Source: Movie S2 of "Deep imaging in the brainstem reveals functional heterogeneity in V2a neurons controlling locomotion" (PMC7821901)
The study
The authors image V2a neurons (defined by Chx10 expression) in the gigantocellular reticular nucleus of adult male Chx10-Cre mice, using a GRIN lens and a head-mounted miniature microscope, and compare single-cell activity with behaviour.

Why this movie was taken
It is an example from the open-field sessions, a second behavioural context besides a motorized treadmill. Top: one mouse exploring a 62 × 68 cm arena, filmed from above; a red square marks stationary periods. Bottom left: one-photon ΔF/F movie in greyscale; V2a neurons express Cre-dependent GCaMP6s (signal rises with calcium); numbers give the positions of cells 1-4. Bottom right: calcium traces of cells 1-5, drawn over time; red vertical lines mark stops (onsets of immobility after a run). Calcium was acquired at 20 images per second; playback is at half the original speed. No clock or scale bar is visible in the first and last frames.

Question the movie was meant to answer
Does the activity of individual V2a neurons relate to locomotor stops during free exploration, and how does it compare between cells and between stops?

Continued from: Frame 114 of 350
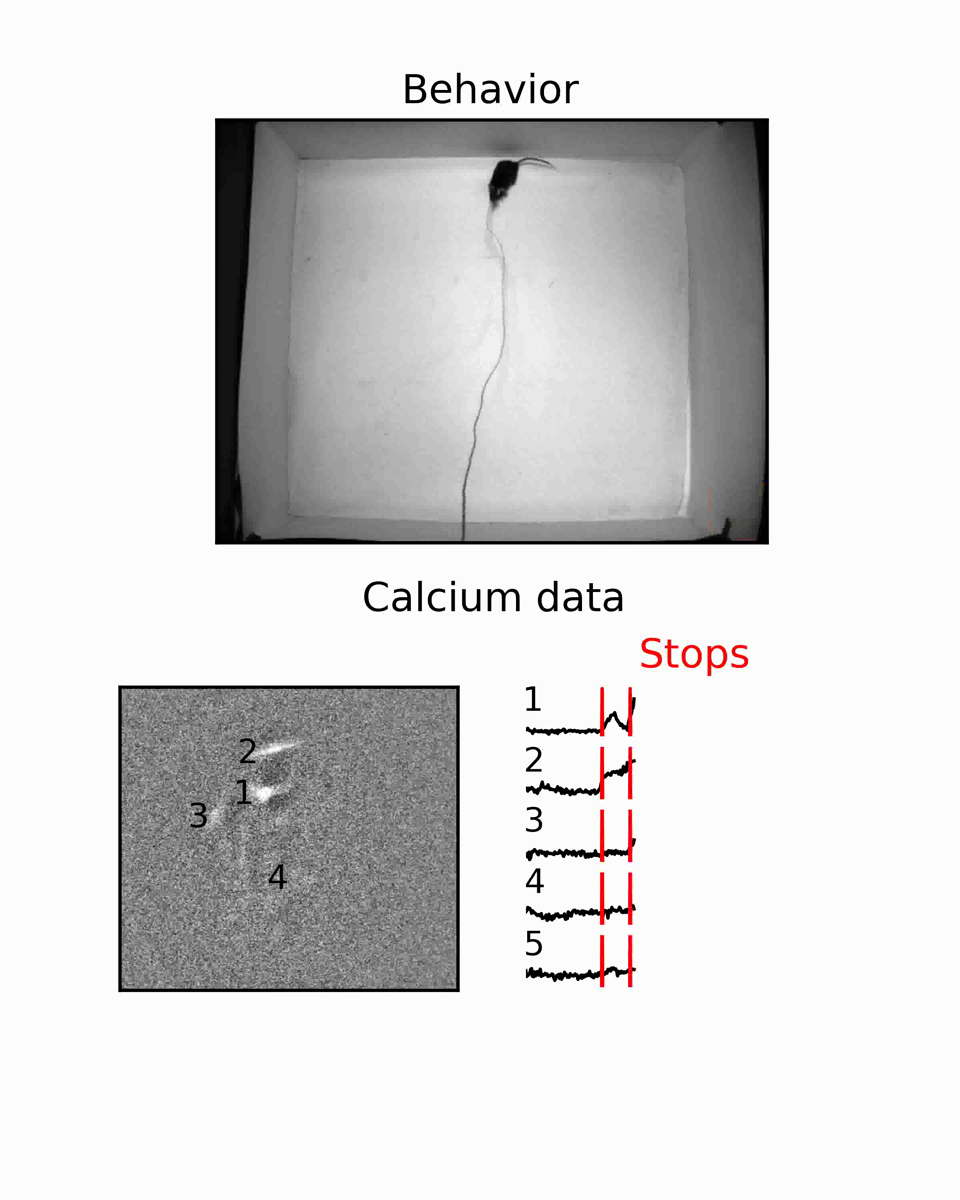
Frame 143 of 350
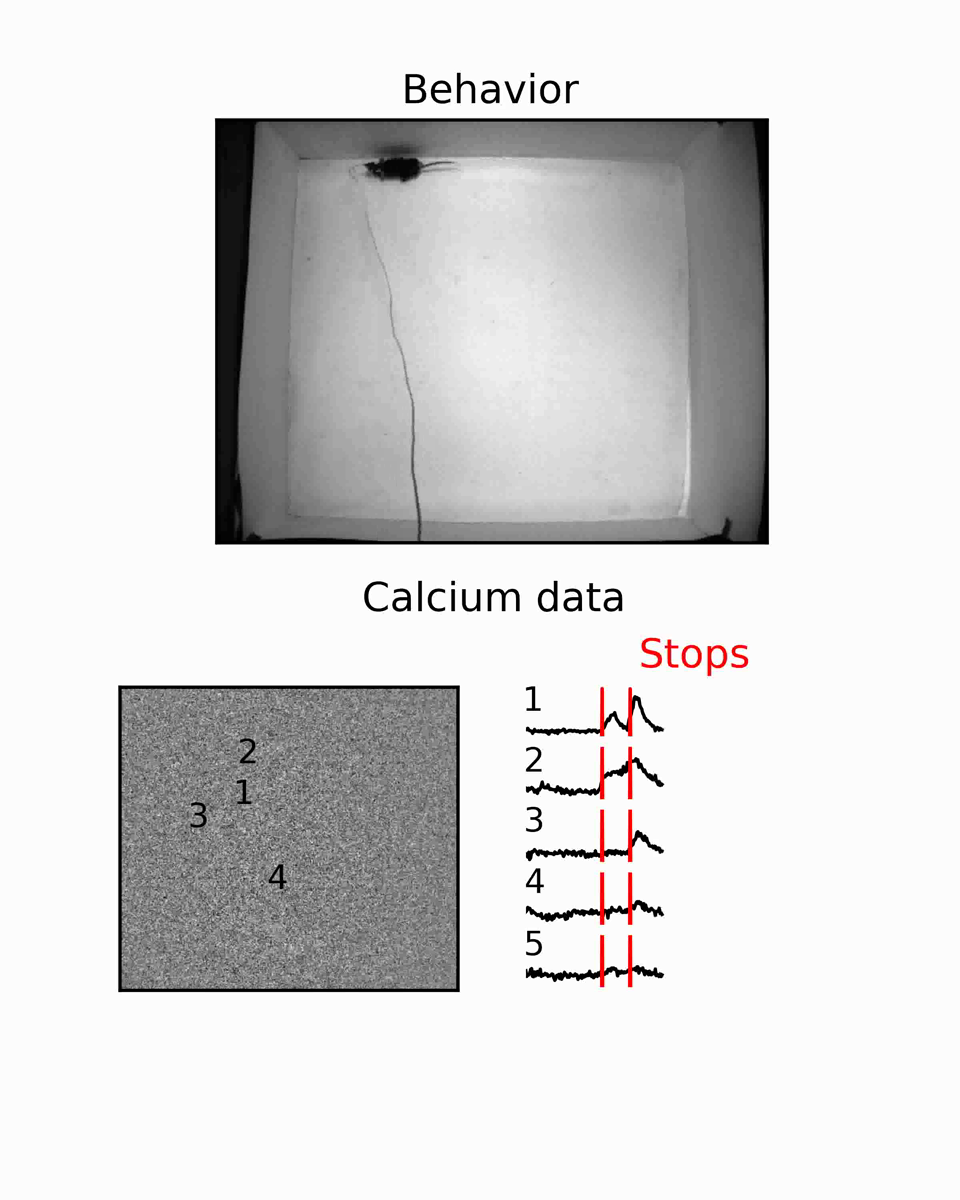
V2a neurons 1–3 fall silent, or nearly so, as the mouse leaves its second stop and walks again. Cell 1 peaks soon after the stop, above its first response, and returns to baseline. Cell 2 tops out at about the same time and nearly recovers, while cell 3 gives a smaller transient that also fades. Cell 4 makes only a slight bump and cell 5 barely changes.

The mouse holds still, then swings its head and trunk right and walks quickly along the wall in its original direction. The peaks come about midway through the stillness, and cell 1 has lost about half of its signal before the trunk starts to turn; calcium keeps falling through the turn and walk. Because GCaMP6s fades slowly, the bursts probably ended well before walking resumed. This fits a brief halting signal whose end permits stepping, and it shows that the mouse can stay still for a while as the signal wanes.

This right turn, like the earlier one, brings no new rise, which weakens a general head-movement or motion explanation. A left-turn contribution, especially in cell 2, remains possible.

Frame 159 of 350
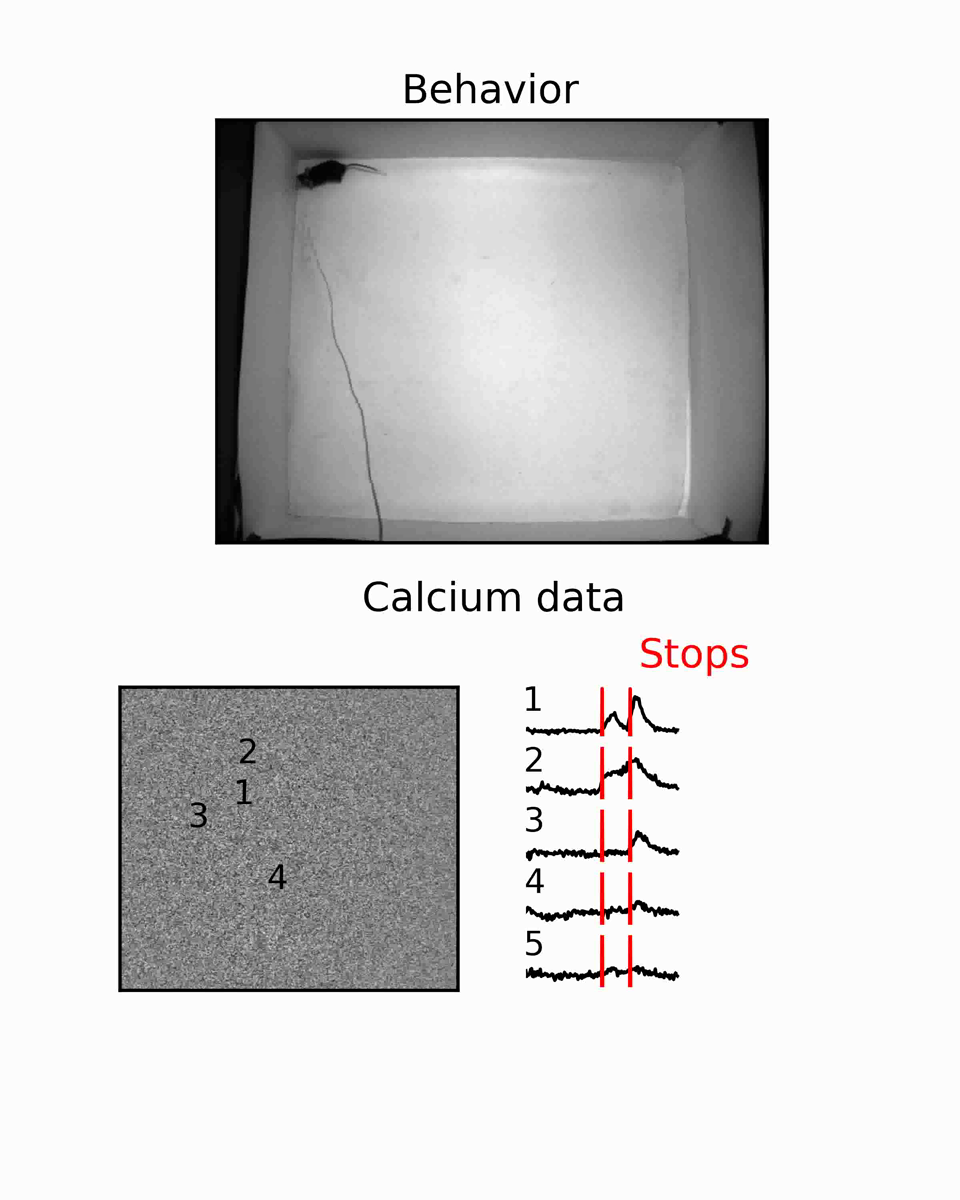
V2a neurons 1–3 complete their return to baseline while the mouse walks on and then slows into the next corner, so the calcium left from the second stop clears without a new burst. Cell 2, the slowest to recover, loses most of its remaining signal, while cells 1 and 3 flatten out and cells 4 and 5 show nothing beyond noise. The mouse keeps stepping along the wall for about one and a half trunk lengths until its head reaches the corner. Walking again proceeds with these cells quiet, as it did before the first stop, which supports a signal confined to stops rather than one that tracks stepping.

The animal loses speed gradually across the whole stretch, unlike the abrupt braking before the first stop, and ends almost still with its head angled slightly left. No stop is scored and no trace rises, so arriving at a wall does not by itself recruit these cells. The silence of cell 2 modestly weakens the left-turn explanation for its earlier climb, but this bend is much smaller than that pivot, and any burst that has only just begun would not yet show.

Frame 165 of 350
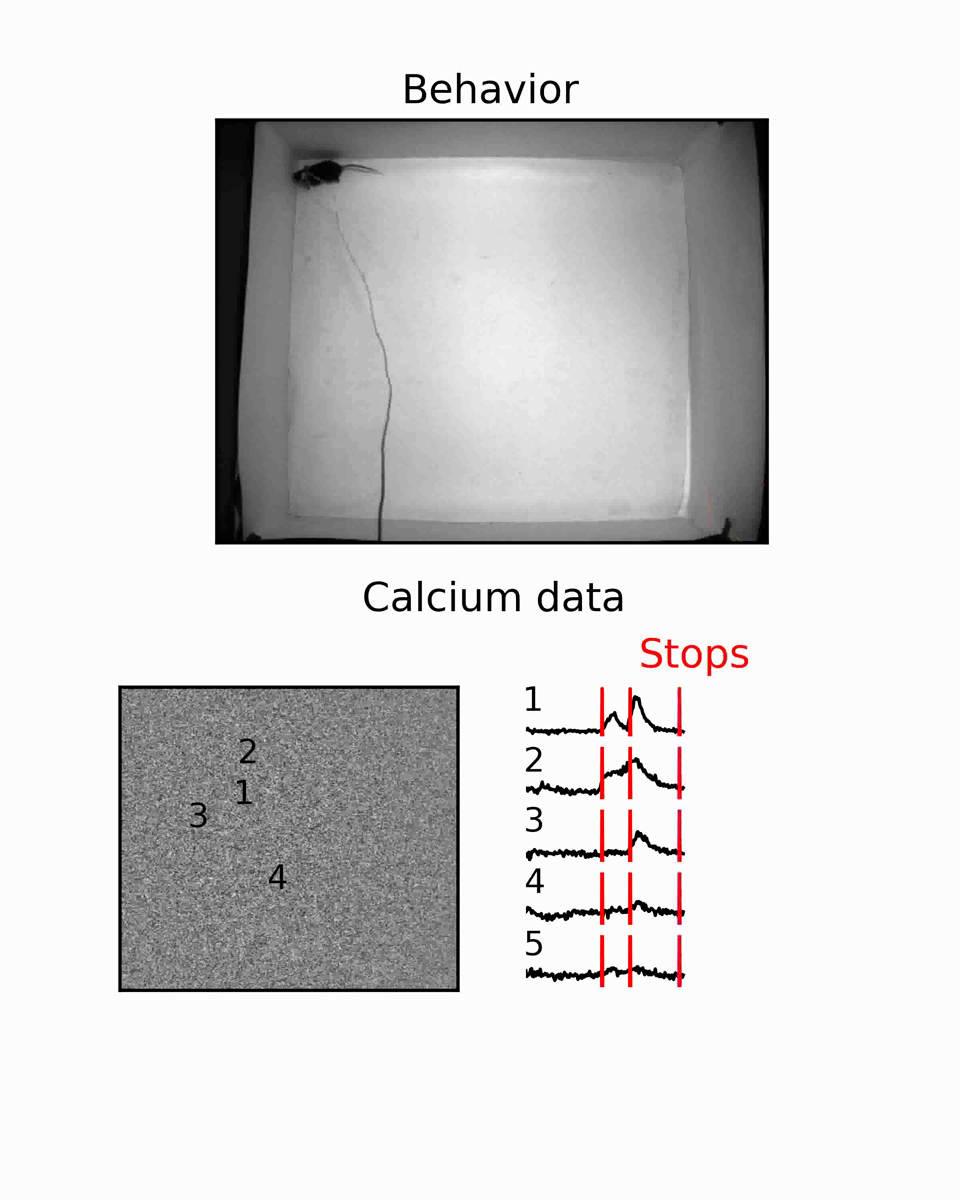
V2a neurons 1–3 show no clear calcium rise as the mouse makes its third scored stop, in the corner it has just reached. The gradual slowing noted before was therefore the end of a long braking phase. The animal holds its place, motionless at first and then with only small head adjustments, and the stationary marker, which flags only the onset, has gone without it setting off.

All five traces stay near baseline past the stop line, and no soma emerges from the ΔF/F grain. Cells 1 and 2 were already rising after a similarly short interval at the first stop, so a matching early burst seems absent, although a later or weaker one could still appear. Immobility alone thus does not guarantee recruitment. Perhaps the corner let the mouse coast to a halt with little descending stop drive, or other V2a cells carried the signal; the frames cannot distinguish these.

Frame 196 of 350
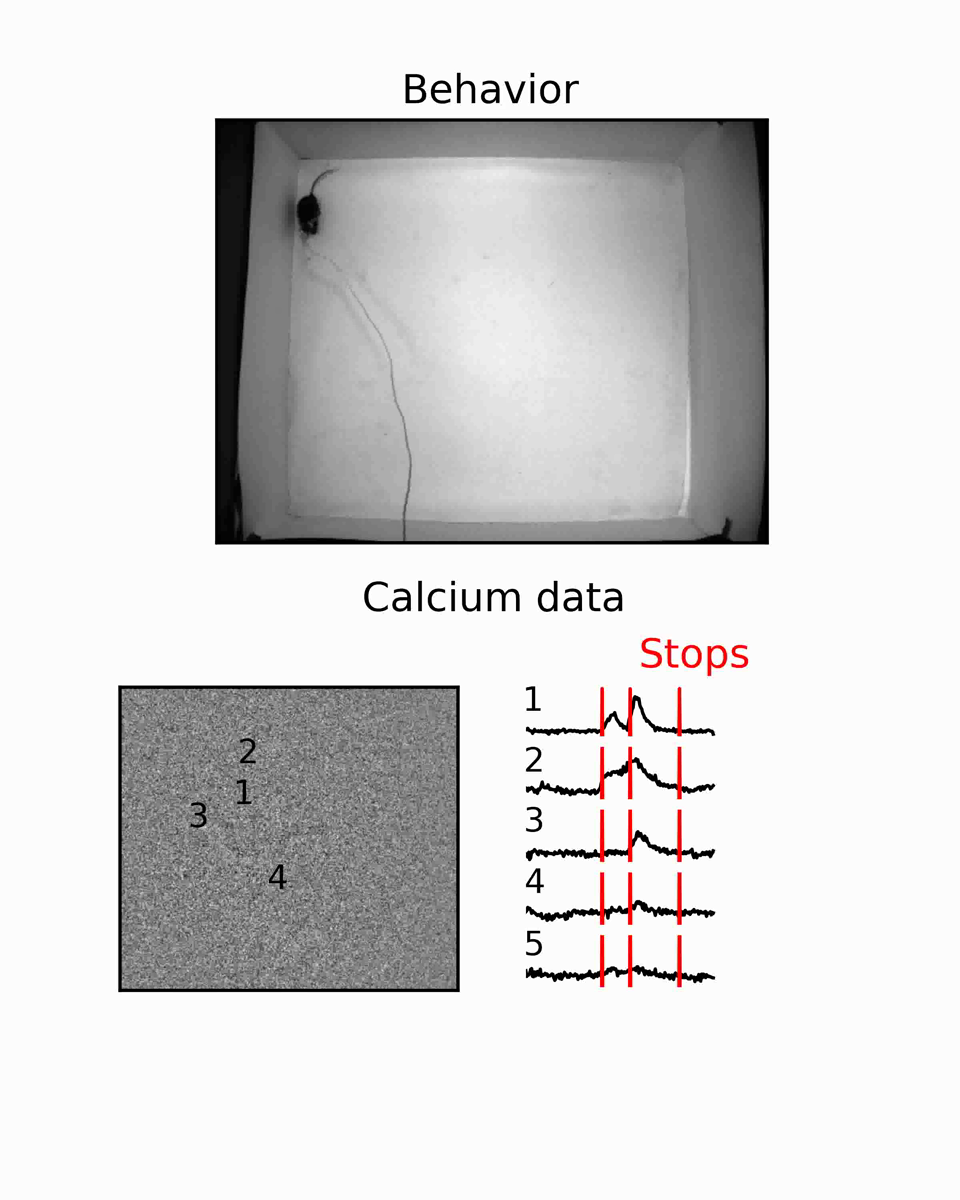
V2a neurons 1–5 stay near baseline well past the third stop, so the delayed response left open earlier does not appear. Both earlier stops had produced clear peaks in cell 1 by a similar delay, so this stop lacked a detectable burst in these cells. Recruitment therefore varies from stop to stop, perhaps with how much active braking is needed, although weak firing or a contribution from other V2a cells remains possible.

After a short hold, the mouse swings its head and then its trunk left by roughly a quarter turn and edges out of the corner along the side wall, slowing again at the end without a new scored stop. This left turn is comparable to the pivot before the second stop, yet cell 2 shows only a slight late upward drift, within its earlier wander. That weakens a left-turn explanation for its earlier climb much more than the small bend did. It also argues against general head movement or tissue motion as the source of the large transients.

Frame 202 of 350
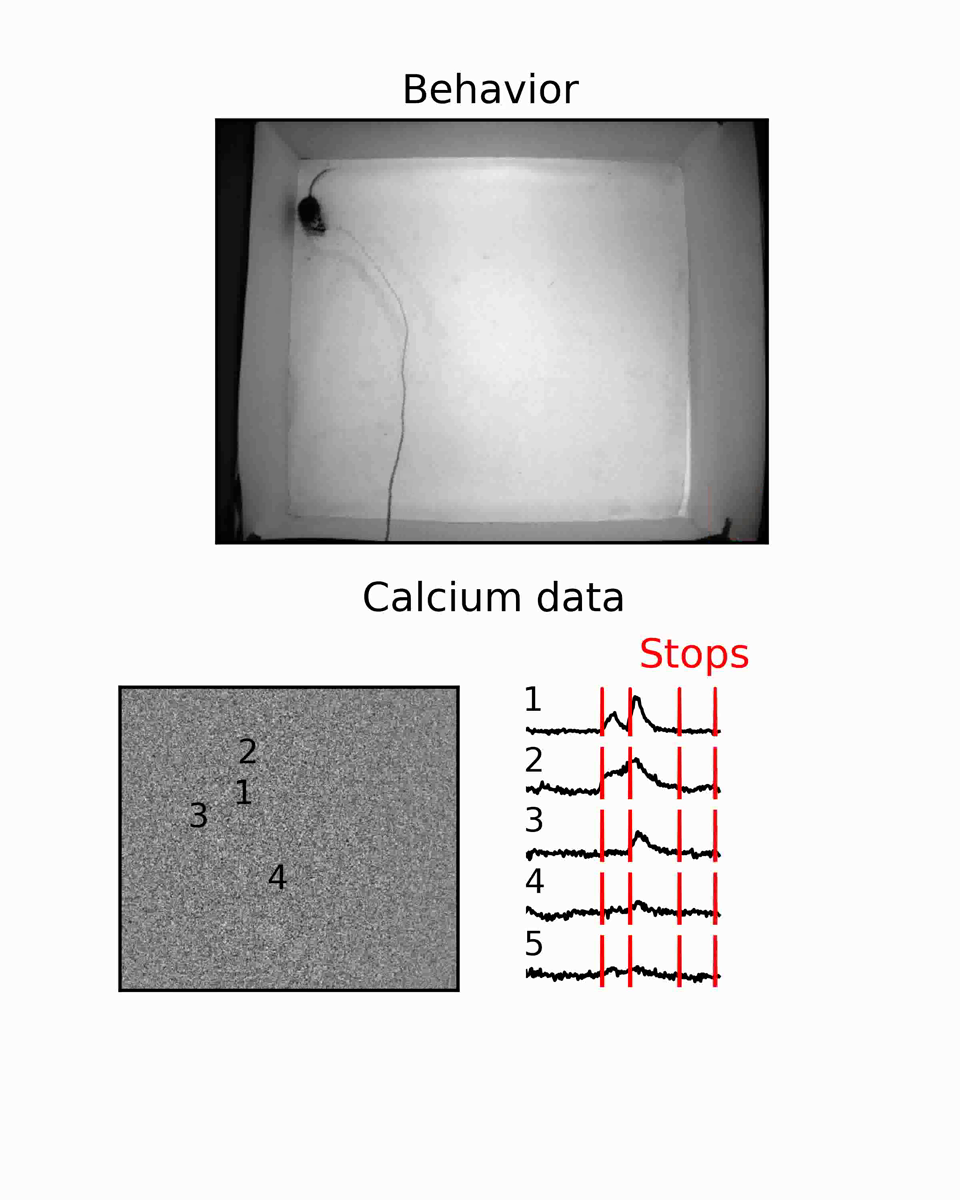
The mouse makes its fourth scored stop, and V2a neurons 1–5 again show no clear calcium rise as it begins. The slowing at the end of the last interval was therefore braking. The animal holds its trunk beside the side wall and turns only its head, slightly left toward the open arena. The stationary marker has come and gone at the onset, and stepping has not resumed.

All five traces stay near baseline past the stop line, and cell 2's slight upward drift does not build into a transient. Cells 1 and 2 had begun rising this soon after the first stop, so a matching burst around braking seems absent, though a later one remains possible. The third stop ended a long, fast walk that slowed gradually, whereas this one followed only a short, slow advance out of the corner. The two silent stops therefore do not share how far or how fast the mouse had walked; what they may share is gentle braking, which would fit the guess that recruitment depends on how actively stepping must be braked.

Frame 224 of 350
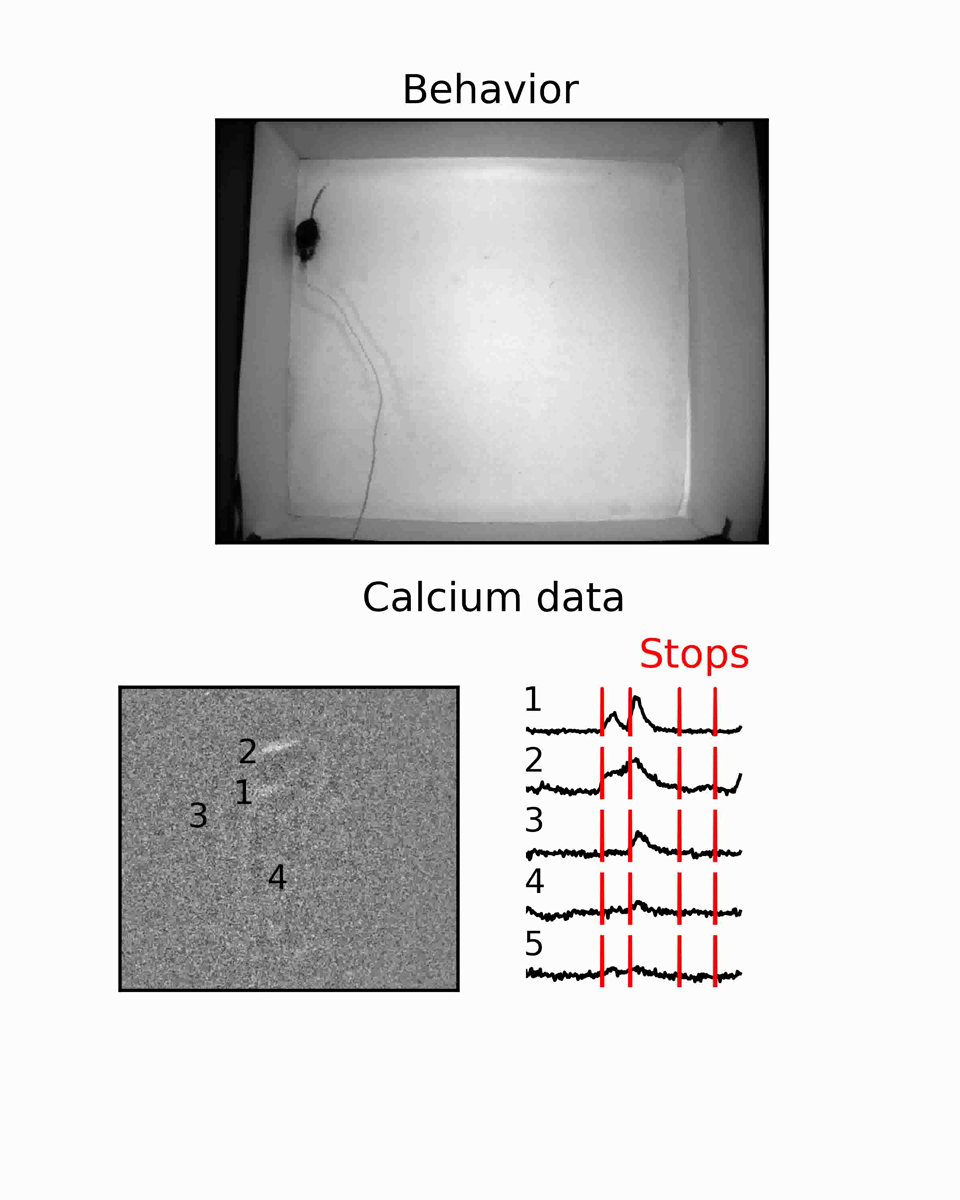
V2a neuron 2 starts a new burst, and cell 1 begins to follow, as the mouse brakes from a short advance. The fourth stop itself passes without the delayed response left open earlier: all five traces stay near baseline while the animal holds still, then swings its head right to line up with the wall and steps forward by about half a trunk length.

As this advance loses speed, with the mouse still creeping forward, a patch emerges beside label 2, and a weaker one beside label 1 about three frames later; cell 2's trace climbs steeply, cell 1's only slightly. No stop is scored yet, so firing may precede the scored onset, as cell 1's did at the second stop.

Such a short advance weakens my guess that recruitment scales with how much stepping must be braked. A postural or head-movement contribution remains possible, and faint streaks elsewhere could reflect slight tissue motion, though the steep rise mainly in cell 2 favours real firing.

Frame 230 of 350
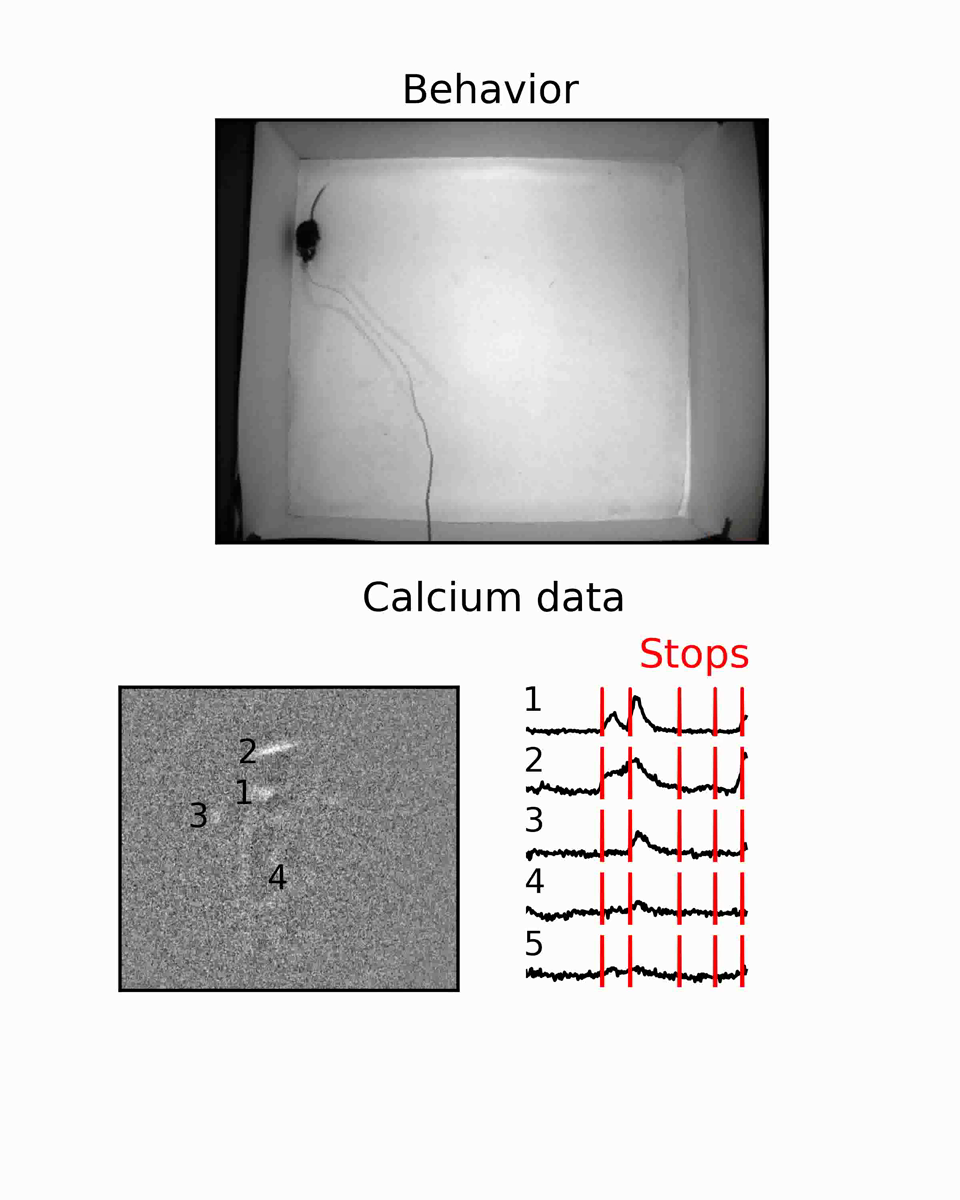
V2a neurons 2 and 1 are strongly active as the mouse's braking becomes its fifth scored stop. Cell 2's calcium was already climbing steeply before the stop line appears, and GCaMP6s lags spiking, so its burst must have begun before scored immobility, during deceleration. That fits a role in producing the halt rather than merely reporting it, though timing alone cannot show cause.

Cell 2 now slightly exceeds its peak around the second stop, while cell 1 gives a smaller transient that is already levelling off. A faint patch beside label 3 and a slight upturn in its trace suggest cell 3 is joining; cell 5 rises a little, and cell 4 shows nothing clear. Cell 2 leads cell 1 by a few frames here, as at the first stop, but this time its climb starts clearly before the stop line and cell 1's share is smaller, so strength and timing relative to the stop vary between stops.

The mouse is motionless through the marked period, trunk in place and head along the wall, and stays there when the marker disappears. Growth of these signals without a turn or any visible movement further weakens a turning or tissue-motion explanation.

